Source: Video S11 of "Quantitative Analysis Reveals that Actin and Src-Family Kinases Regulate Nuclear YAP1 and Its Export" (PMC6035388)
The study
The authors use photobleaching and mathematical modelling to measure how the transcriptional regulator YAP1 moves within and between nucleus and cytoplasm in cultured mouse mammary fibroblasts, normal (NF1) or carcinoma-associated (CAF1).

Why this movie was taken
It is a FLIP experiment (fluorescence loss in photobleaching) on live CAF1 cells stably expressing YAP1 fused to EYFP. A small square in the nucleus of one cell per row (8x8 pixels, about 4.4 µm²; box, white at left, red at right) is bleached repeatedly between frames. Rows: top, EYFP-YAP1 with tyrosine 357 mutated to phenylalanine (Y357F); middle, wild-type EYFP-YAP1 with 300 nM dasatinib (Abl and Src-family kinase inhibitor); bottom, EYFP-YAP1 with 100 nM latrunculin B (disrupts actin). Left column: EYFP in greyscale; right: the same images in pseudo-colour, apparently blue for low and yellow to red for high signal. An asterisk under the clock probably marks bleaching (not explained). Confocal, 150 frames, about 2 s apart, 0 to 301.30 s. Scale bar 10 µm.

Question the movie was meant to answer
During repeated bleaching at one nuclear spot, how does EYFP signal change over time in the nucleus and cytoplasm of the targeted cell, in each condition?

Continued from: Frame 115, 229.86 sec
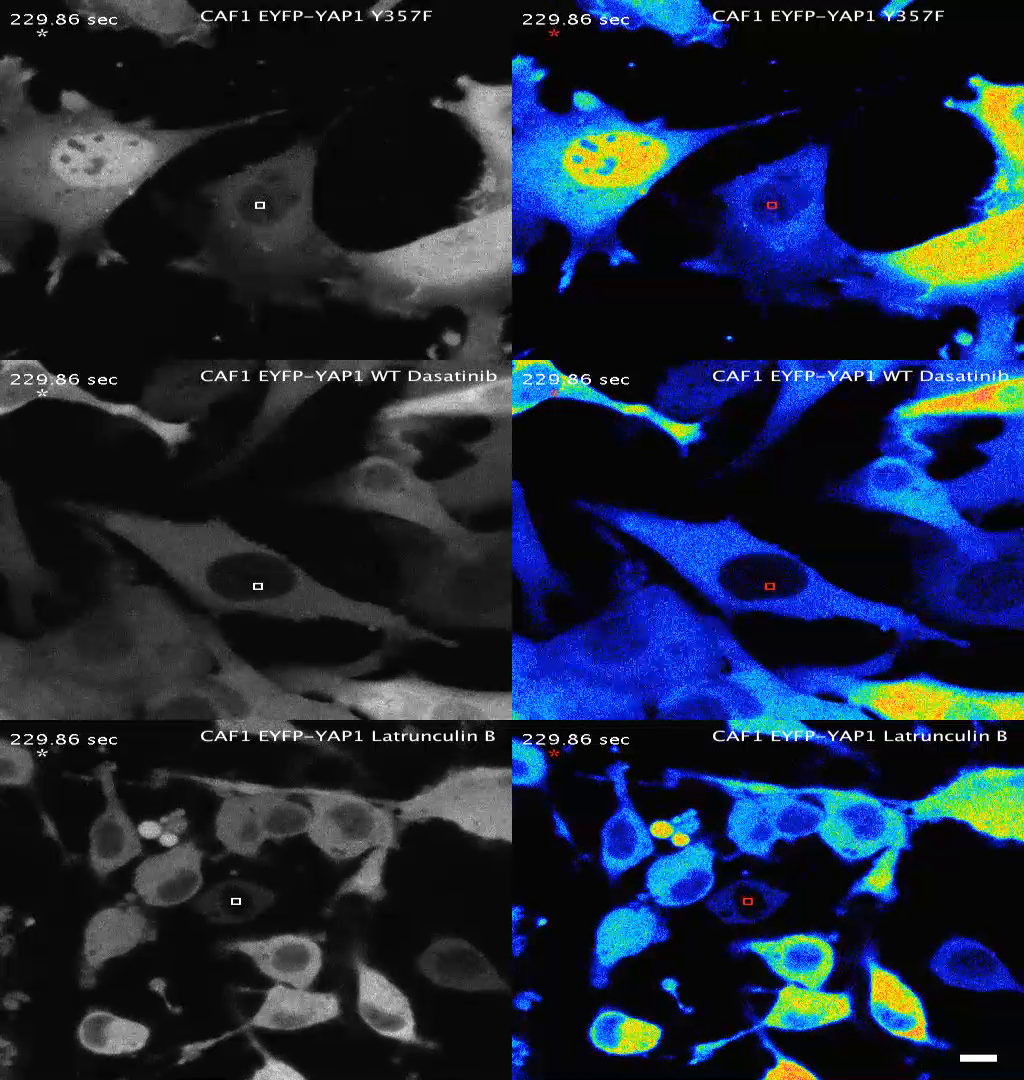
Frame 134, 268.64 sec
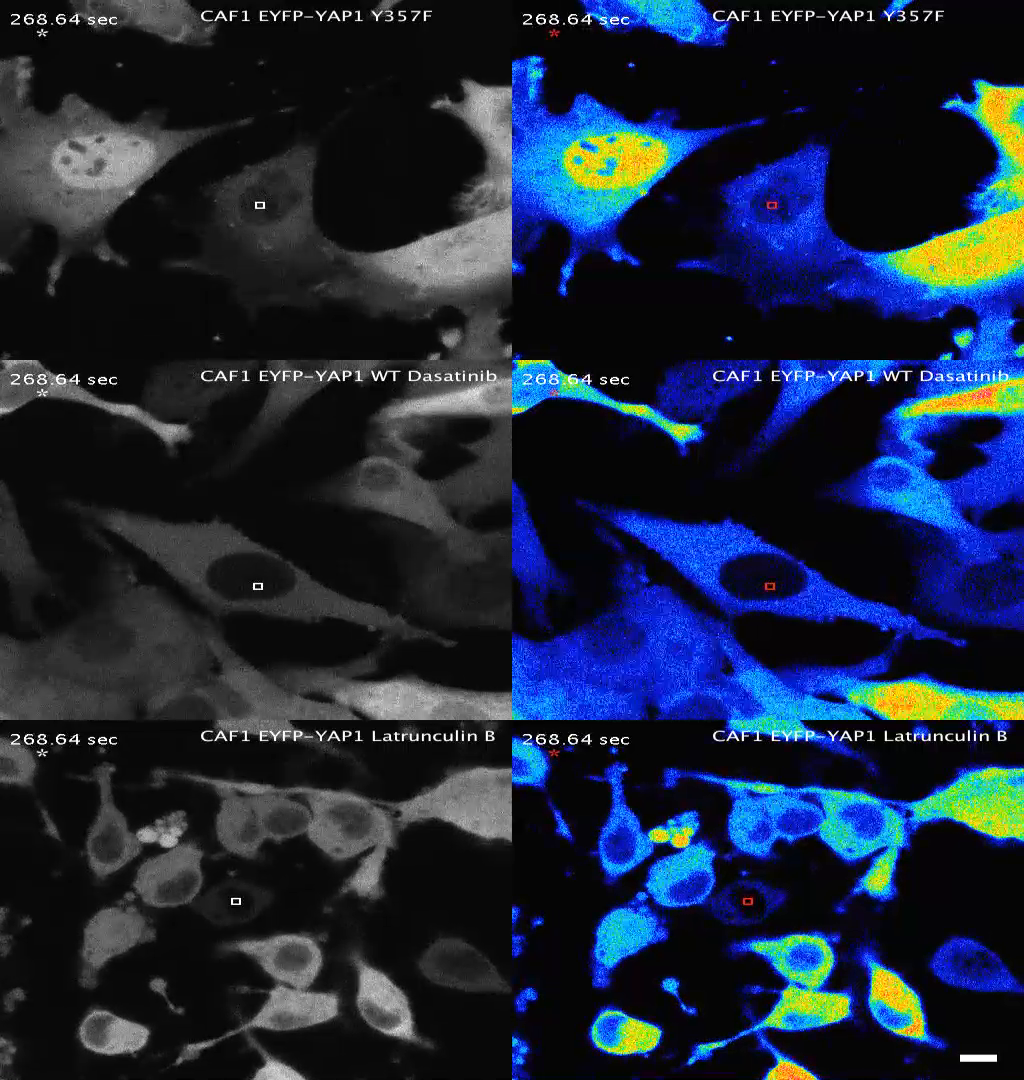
The targeted cells remain in their slow drain. The Y357F cell loses about another tenth from both pools, still with a shallow step, leaving its cytoplasm at just over half its starting signal. The latrunculin cytoplasm drops by about a seventh, to under 30% of its start, though it still stands above background. The dasatinib nucleus stays at about a fifth of a well-filled cytoplasm that retains about three quarters of its signal, so after more than four minutes of bleaching only a modest part of that reservoir has been lost through the sink.

Edge remodelling, probably driven by actin, continues in the untargeted Y357F cells. The nuclear-enriched neighbour's thin process, after lengthening by about 15 µm, now draws back and leaves a short piece that looks detached at its former tip, although a strand too thin to see may still join them. A rounded bump on the same cell's edge flattens as a new dim one rises beside the process. Another neighbour spreads a textured, ridged sheet along an inner margin that had ruffled before. In latrunculin, the fragmenting body now shows more bright lobes beside its small spheres; remaining cortical contractility or cell death could explain this.

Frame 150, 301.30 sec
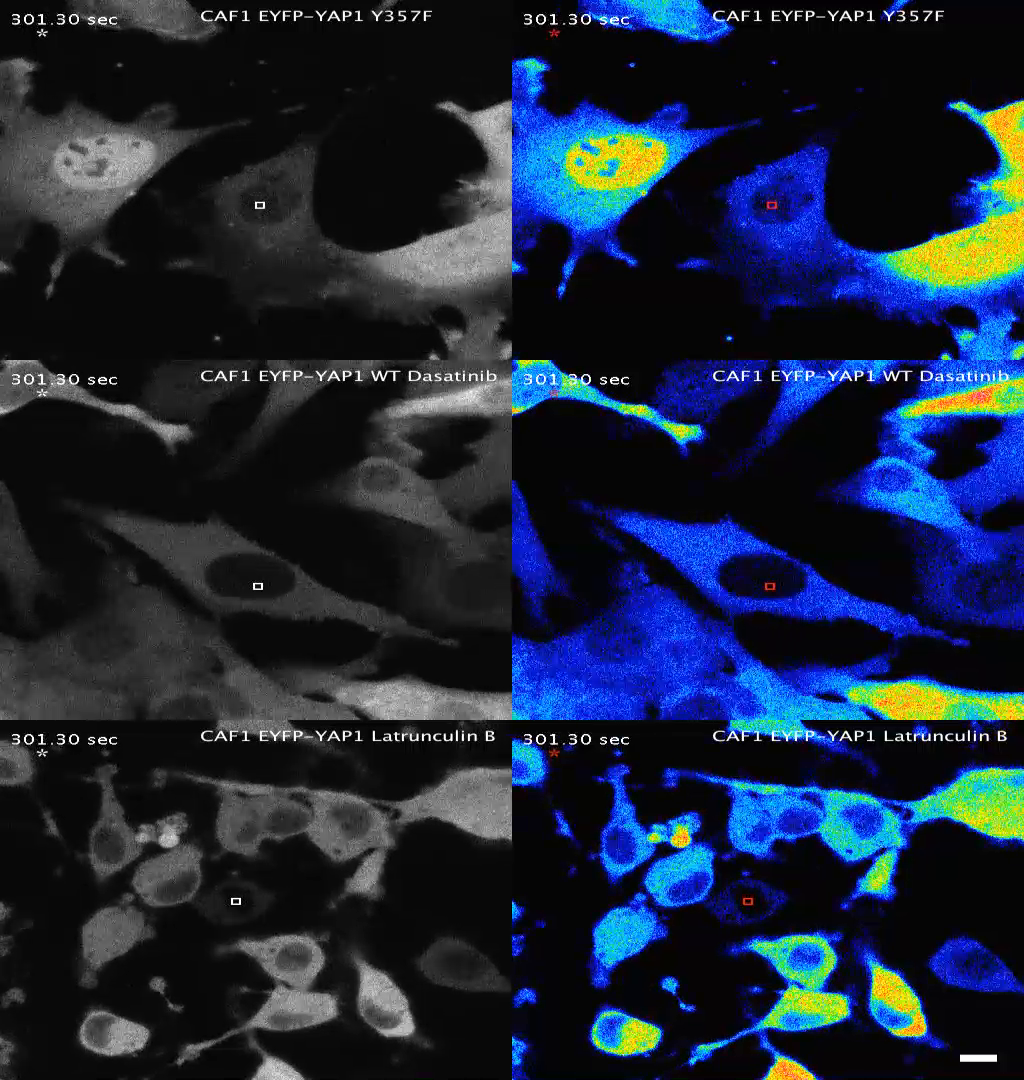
The targeted cells end in the same slow tail, losing only about 3 to 6% more. The final pattern answers the FLIP question: nuclear YAP1 falls to between a sixth and a third of its start in every condition, but cytoplasmic loss differs. Y357F loses half its cytoplasmic signal and keeps a shallow nuclear step, so YAP1 evidently crosses the envelope and feeds the sink. The dasatinib cytoplasm keeps about three quarters of its signal beside a nucleus at a fifth of that level, consistent with slow import, with fast export that rescues molecules before they are bleached, or with cytoplasmic binding that leaves little YAP1 free to enter. The latrunculin cytoplasm retains only about a quarter, but its small volume, and possible direct bleaching of cytoplasm above and below the nucleus, prevent a direct comparison of rates, and no untreated wild-type cell is shown here. Untargeted neighbours end less than a tenth lower on average.

The nuclear-enriched Y357F neighbour enlarges its rounded, dim-centred protrusion beside the shortened process, so its edge is still remodelling, probably through actin. In latrunculin, the fragmenting body's bright lobes rearrange, leaving one dominant sphere, although others may have left the optical section.

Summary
YAP1 shuttles through nuclear pores, so a bleached spot in the nucleus becomes a sink: nuclear molecules reach it by diffusion, cytoplasmic ones only after import. At 0 s, Y357F is enriched in the targeted nucleus, whereas the dasatinib and latrunculin nuclei are already depleted. By about 36 s all three nuclei have lost a third to nearly half of their signal, well beyond the spot, showing a largely mobile nuclear pool; they reach half their start after about 73 s (Y357F), 85 s (dasatinib) and 46 s (latrunculin). Cytoplasmic loss is slower and differs: by 301 s about 50% of the cytoplasmic signal remains in the Y357F cell, 74% in the dasatinib cell and 27% in the latrunculin cell. These losses continue steadily through most of the movie. Untargeted neighbours dim by about 5 to 9% on average, so imaging alone cannot explain the main losses, though it accounts for a small part of the dasatinib decline. Meanwhile, Y357F neighbours ruffle repeatedly from about 60 s, one extends a thin process by about 15 µm and then draws it back, and one latrunculin body fragments.

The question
The movie answers partly. Nuclear signal falls first in every condition (0 versus 36 and 75 s). Y357F then loses cytoplasmic signal too, with only a shallow step at the nuclear envelope (75 to 301 s), so the two pools are evidently coupled by exchange. Under dasatinib the cytoplasm falls only modestly and the envelope step stays sharp (152 to 301 s). Slow import or cytoplasmic retention would do this, but so would fast export that returns molecules before they are bleached. Dasatinib has been seen to raise LATS-site phosphorylation of YAP in other cells [PMC6378979], and mutating LATS sites slows YAP1 export [PMC8313864], so export deserves equal weight. With latrunculin B both pools drain, consistent with YAP1 still crossing the envelope, but a small cell would empty quickly anyway, and in rounded cells the beam may bleach cytoplasm above and below the nucleus. A companion movie of one untreated wild-type CAF1 cell shows its cytoplasm falling to about 45 to 50%, close to the Y357F cell. The time course is clear; transport rates are not, with one targeted cell per condition and different starting levels and volumes.

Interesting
1. Neighbouring Y357F cells differ in nuclear enrichment, strong in one and modest in the targeted cell. Local spreading, cell-cycle stage, LATS activity or expression level could set this. The difference is clear, its cause unknown. FLIP on many cells, with shape, expression and S112 phosphorylation (mouse YAP1) measured in each, would test it.

2. Y357F cells ruffle and extend protrusions within minutes, yet the nuclear-enriched neighbour's YAP1 distribution hardly changes, even as its process lengthens and then draws back. Brief edge remodelling may be too local or too short to shift YAP1 balance. I am moderately sure of the observation, less of its meaning. Optogenetic Rac activation with an actin marker and YAP1 imaging would test it.

3. In latrunculin, a bright body splits into lobes and spheres. It may be a dying cell, or blebbing driven by remaining cortical contractility; concentrated cytoplasm could explain its brightness. The reshaping is clear, the cause uncertain. Annexin V or a caspase reporter, blebbistatin, and z-stacks would separate these.

